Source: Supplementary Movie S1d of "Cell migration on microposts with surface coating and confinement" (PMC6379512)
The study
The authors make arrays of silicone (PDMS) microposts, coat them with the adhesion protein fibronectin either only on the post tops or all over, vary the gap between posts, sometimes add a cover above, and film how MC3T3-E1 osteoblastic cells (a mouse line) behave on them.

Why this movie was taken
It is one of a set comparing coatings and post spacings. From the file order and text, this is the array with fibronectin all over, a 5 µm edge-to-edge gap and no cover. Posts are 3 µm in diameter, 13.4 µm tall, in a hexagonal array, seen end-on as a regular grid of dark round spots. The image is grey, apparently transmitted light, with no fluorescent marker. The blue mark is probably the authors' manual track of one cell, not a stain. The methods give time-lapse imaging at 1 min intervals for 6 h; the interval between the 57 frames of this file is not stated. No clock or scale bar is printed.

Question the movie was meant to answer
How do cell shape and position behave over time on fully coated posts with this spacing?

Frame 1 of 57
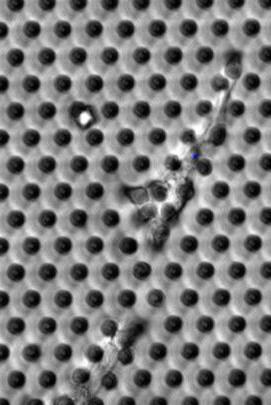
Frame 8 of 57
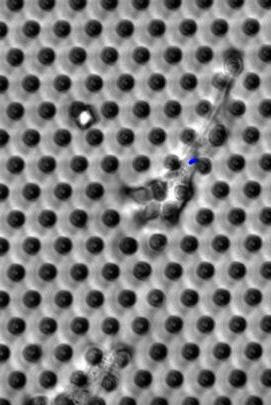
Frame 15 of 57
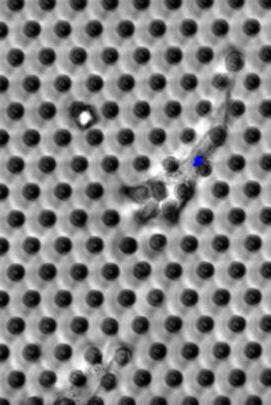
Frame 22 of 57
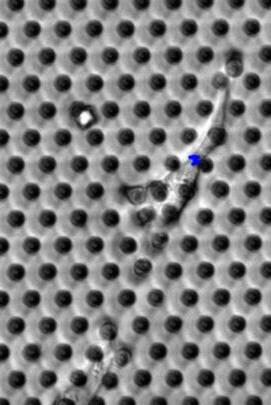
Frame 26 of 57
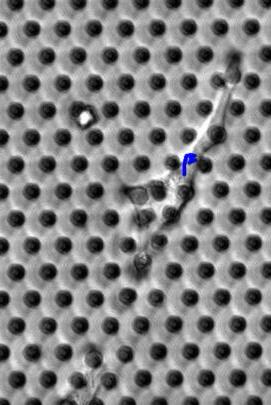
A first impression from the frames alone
The tracked point shuttles out and back through a body whose grips stay put. Seen: the track runs several post pitches toward the lower cell (mostly frames 22-43), pauses, then returns from about frame 51. Posts at the side of the body, especially the pale displaced one, stay displaced throughout. The mottled cytoplasm first seen near the body moves along with the mark (frames 26-33), leaving a smoother area behind it. Inference: the nucleus and surrounding cytoplasm may travel inside an anchored cell envelope, so a one-point track would overstate migration of the whole cell. The tracked structure is not identified, so the tracker may also have followed a changing shape.

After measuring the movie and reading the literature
Tracking mark follows the cell's moving middle
In one filmed bone-forming cell wedged between tiny posts, the hand-drawn track goes out and back while a few posts stay bent, but the cell's two arms also retract and regrow so that its middle moves much as the track does, and no visible content was shown to travel inside a fixed cell.

What cannot be tested comes first: this movie has no nuclear label, so neither the nucleus nor the tracker's target can be identified, and there is one cell with one excursion.

The first reader saw the authors' blue track run along the cell and return while posts at the body stayed bent, and suggested that nucleus and cytoplasm travel inside an anchored envelope. Two visible parts hold. The mark travels 26.6 um (3.3 post pitches) and returns 19.6 um. Three of four measured posts remain 0.8-1.0 um off their sites in 53-57 of 57 frames, against a 0.1 um background. Drift is negligible.

Two parts fail. The envelope is not fixed. After subtracting the regular post pattern, a long upper arm is seen to collapse at frame 29 and regrow from about frame 52, while a lower arm grows from about frame 21 and is withdrawn after about frame 48. And the unpainted interior does not travel: matching consecutive frames gives no shift above 1 px in 20 of 20 pairs across the outward run and return, whereas an imposed 10 px shift is recovered in 4 of 4. Fixed edges contribute to that match and paint hides the axis, so a small moving patch is not ruled out; some grains do rearrange by eye.

The midpoint between the cell's ends predicts the mark with r=0.966 and a 2.6 um error, against 13 um for a fixed starting point. The simplest account is that the author clicked the perceived middle of an elongated cell, which is inference. Several measurements do not fit it neatly. Step-by-step agreement is only moderate (r about 0.68). The mark lags the midpoint on the way out and jumps 10.6 um in one frame on the return. The area centroid moves only about 73% as far as the mark. Either arm's end alone correlates almost as well. In S2a the mark departs from mid-length during its excursion.

In the other movies, out-and-back travel was seen in 0 of 4. Outline and mark both barely move in the two narrow-gap movies.

The paper states manual tracking and presents the movie as locomotion. Its fixed-cell figures at this spacing show post-bound actin and long arms, not this time course. Separate tracking of nucleus and centroid in oscillating elongated cells is already published (PMC3972233). What is left is a caution about this one track: much of its length reflects arm exchange around held posts.

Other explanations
1. Nucleus and cytoplasm travelling in a fixed anchored envelope (first reader). Against: ends move by tens of px; unpainted interior shows no axial shift in 20 of 20 consecutive pairs beyond 1 px. For: held posts, mark-midpoint mismatch, grain rearrangement by eye. About 0.08.
2. The nucleus re-centres as the arms exchange length and the tracker followed it. It gives nearly the same track; no nucleus is identifiable. Counted separately, about 0.12. A check gives no support, but the track's own paint hides the most relevant pixels.
3. Mainly hand-tracking error. Plausible for the 10.6 um step at frames 51-52, since the midpoint changes gradually there; not for the whole excursion. About 0.05.
4. Drift. Lattice origin moves about 0.8 px against 105 px for the mark. Below 0.01.

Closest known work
PMC3972233 (opened, passages): nearest paper. Glioma cells forced bipolar on fibronectin stripes; C6 nuclei oscillate inside the cell, whereas in U87 nucleus and cell centroid oscillate together; extensions, nucleus and centroid tracked separately. Same: elongated cell moving back and forth and the nucleus-versus-cell distinction. Differs: cell type, flat stripes, tracked nuclei. Left as new: only one unlabelled osteoblast between posts, with bent posts held during arm exchange.
PMC9395190 (not opened, search extract): 3D cells with competing front and back protrusion and retraction.
PMC9061871 (not opened, search extract): MC3T3-E1 traction between two post arrays.

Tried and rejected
Whole-outline masks merged the neighbouring cell in 8 of 57 frames; those were left out of one comparison and retained in the corridor version. A wide axial profile saturated and was discarded. Automated outlines of S2a leaked into debris, so S2a was judged by eye only. Unshifted pairing was best of 49 circular shifts, weak evidence with a single excursion. Blind re-tracking by a second person and nuclear labelling could not be done.

